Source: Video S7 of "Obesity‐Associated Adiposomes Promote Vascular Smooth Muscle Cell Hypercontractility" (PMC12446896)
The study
The authors collect adiposomes (extracellular vesicles released by fat tissue) from lean and obese people and from mice on a standard diet (SD) or a high-fat diet, and test what they do to small arteries and to vascular smooth muscle cells.

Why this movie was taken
It is the standard-diet condition of a set comparing adiposomes from the two groups of mice. Cultured vascular smooth muscle cells (the Methods describe human aortic smooth muscle cells) are loaded with the calcium dye Fluo-4 AM, brighter when intracellular calcium rises, and given SD mouse adiposomes with 2 mM calcium in the bath. Confocal, 40x water objective, 2 frames per second. Left: grayscale fluorescence. Right: the same field in pseudocolour; no colour key is given. The printed clock runs from 00:00 to 02:26, read as minutes:seconds. For this experiment the paper states 30 s of baseline, then 120 s with adiposomes; the addition is not marked in the frames seen. No scale bar is visible.

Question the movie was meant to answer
Does the calcium signal in the cell change over the recording, and if so when, where and how?

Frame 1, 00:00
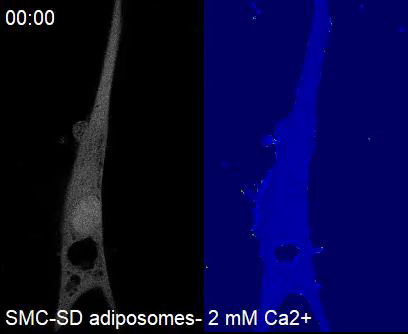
A single vascular smooth muscle cell is at rest, holding its cytosolic calcium low while 2 mM calcium in the bath keeps a steep inward gradient across its membrane. Such cells normally raise calcium by letting it in through voltage-gated, receptor-operated or store-operated channels, or by releasing it from the sarcoplasmic reticulum through IP3 and ryanodine receptors; calmodulin and myosin light-chain kinase then drive contraction, and SERCA and membrane pumps clear the calcium. The experiment asks whether vesicles from the fat of standard-diet mice disturb this balance.

By the stated protocol this is baseline, and Fluo-4 is dim and even along the spindle-shaped body and its long process, with no wave or local hot spot. The brighter oval is probably the nucleus, where Fluo-4 often fluoresces more strongly than in cytoplasm, so it need not mean higher calcium. The large cavity beside it and the smaller ones near the forked end exclude dye, as vacuoles would, and a rounded bleb on the flank suggests mild culture stress. The pseudocolour map is almost uniform and does not pick out the nucleus, so it may be normalised to baseline; its edge speckles are then probably noise where dye is scarce, not calcium sparks.

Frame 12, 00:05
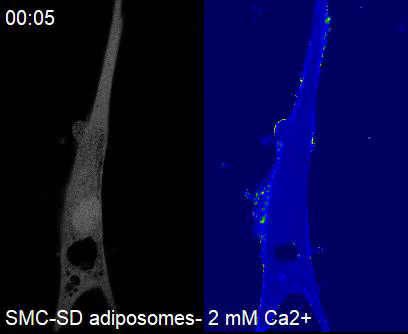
The smooth muscle cell still holds its bulk calcium near rest: Fluo-4 stays dim along the body and process, with no wave and no rise in the nucleus. By the stated protocol this is still baseline, so what changes here should not be credited to adiposomes.

What changes is the cell margin. In the ratio-like map, its signal fades by 2 s, then from about 3 s builds along both edges of the process, around the bleb, and most strongly in the thin flank beside the nucleus. Calcium entering under the membrane could do this, but the raw Fluo-4 shows no matching rim. The bleb and the small vacuoles near the fork change outline over the same seconds, so the cell probably shifted slightly in shape or focus, which inflates a ratio where the cell is thin. I earlier called the edge speckles noise; their ordered growth along the margin fits such a shift better, though local entry is not excluded.

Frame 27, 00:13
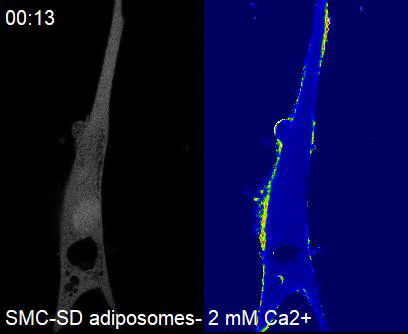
The smooth muscle cell shows no calcium rise: Fluo-4 in cytoplasm and nucleus in fact dips by about 5 to 7% from the start, and by the stated protocol this remains baseline, before any adiposomes.

The marginal signal, however, climbs steadily rather than flickering. Scattered points on the flank beside the nucleus join into a continuous band by about 7 s, then intensify to 13 s; the distal edge of the process strengthens in parallel. Neither band advances into the cell. Calcium entering across the membrane for this long would probably spread inward within seconds unless pumps and buffers held it in a thin shell. Raw Fluo-4 shows no bright rim; instead the thin flank itself reaches farther outward, so dye now lies where there was little at the start.

A crescent also appears from about 7 s on the rim of a small vacuole near the fork, away from the outer membrane. With the nucleus showing a smaller outline as the flank widens, this strengthens the case for spreading of the thin margin or a focus drift toward the substrate, though weak local entry cannot be excluded.

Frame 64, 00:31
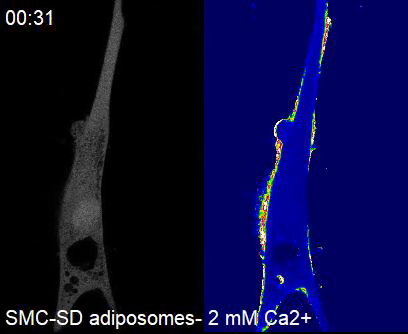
The smooth muscle cell ends the stated baseline with no calcium rise: Fluo-4 in body and nucleus falls to about 8% below its starting level by roughly 18 s, then stays level, with no step as the clock passes 30 s. Bleaching may add to the dip, but the cell's visible footprint widens by about 7% while the nuclear outline shrinks by about a fifth, as if the optical section moved toward the flat base of the cell. Adiposomes would only just have been added, so this says nothing yet about their effect.

The marginal signal grew before that time, so it probably does not come from the vesicles. The flank beside the nucleus first reaches the top of the map at about 15 s and is widest near 25 s; its ragged outer fringe then narrows a little while its core goes on brightening. The band below the bleb keeps strengthening, a thin line develops along the inner edge of the fork, and the small vacuole's crescent brightens in place, as expected if cytoplasm now occupies what was dye-free lumen.

Together these favour a slow change of shape or focus that brings dye into places that held little at the start, where a ratio climbs steeply. Calcium entry confined beneath the membrane remains possible, but the interior shows no sign of it.

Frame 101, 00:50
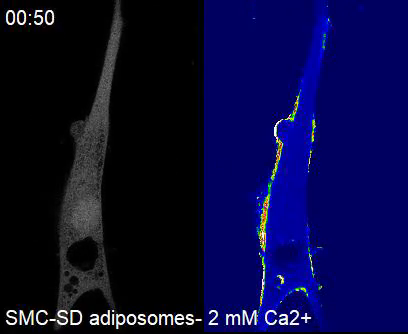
The smooth muscle cell gives no calcium transient or wave in roughly the first 20 s after the stated time of adiposome addition, which argues against a rapid, IP3-type release through the whole cell. From about 43 s, however, Fluo-4 in body and nucleus stops lying flat and begins a slow recovery, only about 3% above its low level by 50 s and still below the starting value.

The geometry turns at almost the same time. The cell's footprint peaks near 38 to 40 s and then shrinks, the nuclear outline enlarges again, and the far end of the process begins to dim. An optical section moving back up from the base of the cell, or thin margins drawing in, would produce all of these without a change in calcium.

The marginal signal recedes with the footprint. The flank beside the nucleus loses much of its top-level signal after about 34 s and thins by 50 s, and the distal edge of the process fades to a trace. The bleb's rim and the small vacuole's crescent stay strong, the line along the fork lengthens slightly, and a first dot on the large vacuole's nuclear side flickers on at 45 to 49 s. Pumps clearing calcium from a thin shell could lower the flank, but its fringe was already narrowing before 30 s, so the decline cannot be confidently credited to the vesicles.

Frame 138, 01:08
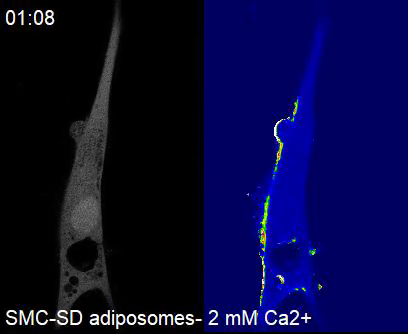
The smooth muscle cell still mounts no calcium transient or wave nearly 40 s after the stated adiposome addition, but Fluo-4 in body and nucleus keeps climbing slowly and is back near its starting level by 68 s, about 8% above its low point. The nucleus becomes more sharply outlined by 65 to 68 s and its outline has regained its starting area. It brightens in step with the cytoplasm, at a constant ratio of nearly 1.4, so this is not calcium entering the nucleus alone.

Meanwhile the process leaves the section from its far end: Fluo-4 there drops by about half between 50 and 68 s while the nearer process holds. Calcium would not be expected to fall steeply at one end while it recovers elsewhere, so a rising or tilting optical section, or a thinning process, is likelier.

The marginal signal keeps receding. The edge opposite the bleb fades slowly until about 62 s, then is almost gone by 65 s, as the flank band beside the nucleus thins. The fork line breaks up by 68 s, while the spot on the large vacuole's nuclear side returns and becomes a short line. Losses and gains at different boundaries again favour a small focus or shape shift. The bleb's rim and the small vacuole's crescent persist, so neither looks like a brief calcium spark.

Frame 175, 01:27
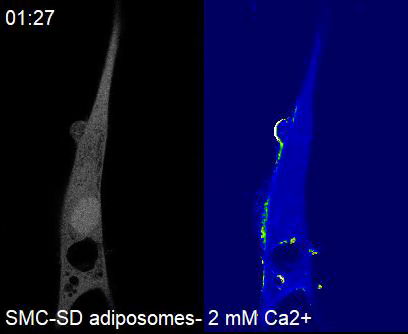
The smooth muscle cell continues its slow brightening almost a minute after the stated adiposome addition: by 87 s Fluo-4 in body and nucleus is about 5% above its starting level and 13 to 16% above the earlier low point. It rises evenly, without a wave front or local origin. A slow gain of calcium could do this, but it tracks the geometry closely: the cell's footprint keeps shrinking, the nuclear outline keeps enlarging and the far process keeps fading, as a rising optical section would show. Vesicle uptake or receptor binding is not visible here, and no abrupt release or entry has followed.

The marginal signal falls most between 65 and 78 s, then more slowly. The flank beside the nucleus loses its highest values and breaks into dots toward the fork, the band below the bleb weakens and shortens, and the fork line fades to a trace. Meanwhile the line on the large vacuole's nuclear side extends and brightens until about 84 s. That vacuole keeps its shape, so a small shift of its edge probably put cytoplasm where lumen had been, raising the ratio locally. Calcium extrusion could dim the flank, but would not readily explain this opposite gain. The bleb's rim and the small vacuole's crescent persist.

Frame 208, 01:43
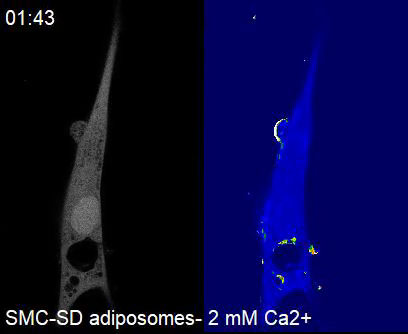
The smooth muscle cell now stands clearly above its resting Fluo-4 level, still without a transient or wave, more than 70 s after the stated adiposome addition. By 103 s body and nucleus are about 11% above the start and 20% or more above the earlier low point, and the map interior brightens with them. The nucleus looks brighter and sharper, but the cytoplasm has risen by the same fraction, so calcium has not risen selectively in the nucleus.

A gradual calcium gain and a changed optical section both fit. The second is favoured by what happens at the thin parts: the distal process falls to roughly 60% of its starting signal as the body brightens, and the flank band beside the nucleus, already fragmented, nearly disappears by 101 s while the band below the bleb shrinks to a trace.

On the opposite flank, a patch beside the large vacuole, already present at 87 s, spreads at 92 to 95 s, contracts, then reaches higher values at 103 s. Faint dye-bearing material lies there just outside the main margin, perhaps a thin protrusion. Local entry could raise its signal, but loss on one flank with gain on the other fits a slight sideways or focal shift.

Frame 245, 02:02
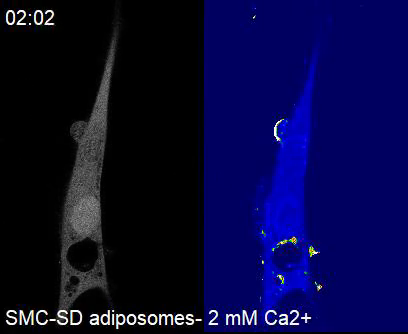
The smooth muscle cell's slow Fluo-4 rise eases but does not stop: by 122 s, about 90 s after the stated adiposome addition, body and nucleus are some 15% above their starting level, with no wave and no abrupt step. The distal process meanwhile falls to about half its starting signal. Until now the interior has risen as the footprint shrank, so most of this gain can be explained by a higher optical section, with a gradual calcium rise not excluded. A faint oval contour emerges around the nucleus in the map from about 113 s, as if the nuclear edge lies slightly farther out than at the start, which matches its larger outline.

The local signals mostly settle. The line on the large vacuole's nuclear side strengthens by 106 s, then reaches a little farther around the rim by about 113 to 116 s, consistent with cytoplasm continuing to occupy former lumen. The patch beside that vacuole persists, and so does a smaller one outside the fork. Neither spreads into the body. In intact artery, smooth muscle sparks rise and half-decay in about 20 ms each [PMC3170618], so these lasting signals are not single sparks; moving protrusions are more plausible, though sustained local entry cannot be excluded. The trace below the bleb nearly disappears.

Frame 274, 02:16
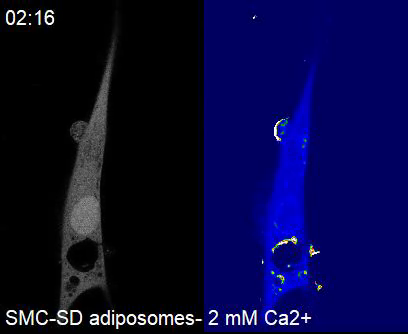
The smooth muscle cell's Fluo-4 begins to climb faster from about 130 s, some 100 s after the stated adiposome addition: body and nucleus go from about 15% to nearly 25% above the starting level by 136 s, together and without a wave. This step is harder to blame on geometry than the earlier drift, because the outlines of the nucleus and large vacuole have almost stopped changing. A slow rise in cytosolic calcium, through entry or leak outpacing SERCA and membrane pumps, becomes more plausible. The distal process still fades and the footprint still shrinks slightly, so a changing optical section continues to contribute.

Boundaries and organelle-rich spots change too. The line on the large vacuole's nuclear side becomes nearly continuous and largely reaches the top of the map by 134 to 136 s, while the last dots on the flank beside the nucleus mostly disappear by about 131 s. Small points appear around the vacuoles near the fork, inside the bleb and, from about 134 s, along the edge opposite it. Such points could be local calcium release, but they persist near structures that exclude dye or shift, so moving organelles against a brightening cytoplasm explain them better, without excluding weak local release.

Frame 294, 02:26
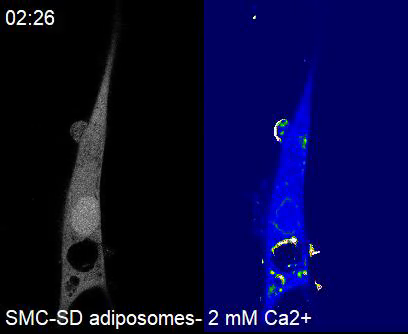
The smooth muscle cell ends with its clearest Fluo-4 rise, continuing the climb that steepened near 130 s. Nucleus, surrounding body and fork base rise almost together, halfway through this late step by about 138 to 139 s, and level off near 144 s at 30 to 40% above the starting level, roughly 45 to 50% above the earlier low point. No front crosses the cell, and the nucleus keeps its constant ratio to cytoplasm, as expected if calcium equilibrates through nuclear pores.

A slow calcium leak or entry outpacing SERCA and membrane pumps could do this. The late step exceeds what the earlier link between brightness and cell outline would predict, while the nuclear outline is steady, so focus alone explains it less well than the drift before. Focus still matters: the distal process drops to about a quarter of its starting signal, one prong of the fork blurs, and a thin nuclear contour sharpens from about 138 s. The process or cell ends may also be thinning or lifting while the body thickens. The spots opposite the bleb and around the fork vacuoles enlarge in place without seeding a wave.

The nucleus and vacuole keep their spacing, so no shortening is evident. The strongest local signals stay at shifting boundaries, several of which changed before addition, and none can be confidently credited to SD adiposomes.

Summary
A vascular smooth muscle cell keeps cytosolic calcium low by balancing membrane entry and sarcoplasmic reticulum release against SERCA and membrane pumps; a large enough rise drives contraction through calmodulin and myosin light-chain kinase. Here Fluo-4 in body and nucleus dips by about 8% in the first 18 s, stays level past the stated addition at 30 s, then climbs slowly from about 43 s. It passes its starting level near 70 s, is about 15% above it by 122 s, steepens from about 130 s and levels off near 144 s at 30 to 40% above it. No wave or abrupt transient occurs, and the nucleus keeps a constant ratio to cytoplasm.

The cell's geometry changes alongside. Its visible footprint widens until about 40 s, then shrinks; the nuclear outline does the reverse until about 120 s; and the distal process fades to about a quarter of its starting signal. Until about 125 s brightness follows these outlines closely, so a moving optical section or a change in cell shape probably accounts for most of it. The late step goes beyond that relation.

The strongest map signals lie on boundaries. The flank beside the nucleus, the process edges and the bleb's rim rise from about 3 to 5 s, before addition. The flank is widest near 25 s, brightest near 34 s and nearly gone by 101 s, while the bleb's rim persists. A line along the large vacuole's nuclear side is established by 68 s and strengthens to the end. No shortening is evident.

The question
Partly answered. The cell shows no large, rapid or propagating calcium response in the roughly 116 s after the stated addition. Its interior signal nevertheless changes: a small dip by 00:18, slow recovery from about 00:43, and a steeper rise from about 02:10 to 02:24 through body, nucleus and fork base almost together, while the distal process fades. The slow part is probably mostly focus or shape; the late part may include a modest calcium rise, which a single-wavelength dye in one optical plane cannot confirm. For comparison, the companion movie with high-fat-diet mouse adiposomes shows an abrupt rise through the cell body at about 62 s, peaking near 81 s at about 2.6 times its preceding level and then decaying; the companion with lean human adiposomes only declines, by about 13%. The SD cell resembles neither. With one cell, no marked addition and no vehicle control, its late rise cannot be assigned to SD adiposomes.

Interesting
1. The late rise outruns the outlines: from about 130 s body and nucleus brighten by some 15 to 18% while the nuclear and large-vacuole outlines stay almost constant. A slow calcium gain is plausible; thickening of the body as the ends thin or lift is the main alternative. Confidence is low to moderate. A ratiometric sensor with z-stacks, with and without bath calcium, would separate them.

2. The small vacuoles near the fork come into and out of sharp outline in turn between 00:00, 00:31 and 02:26, while the large vacuole keeps its shape and its outline grows by only about 8 to 10%. A focus shift is likeliest, though fluid uptake or fusion is possible. Confidence is moderate. Z-stacks with dextran and a LAMP1 marker would test it.

3. The bleb keeps a strong outer rim to the end, and points appear inside it late. Its outer edge moves slightly outward during the first 70 s, so dye entering former background is the likeliest cause of the rim; local calcium entry is possible. Confidence in displacement is moderate to high. A membrane dye, a calcium-insensitive cytosolic dye and removal of bath calcium would separate them.

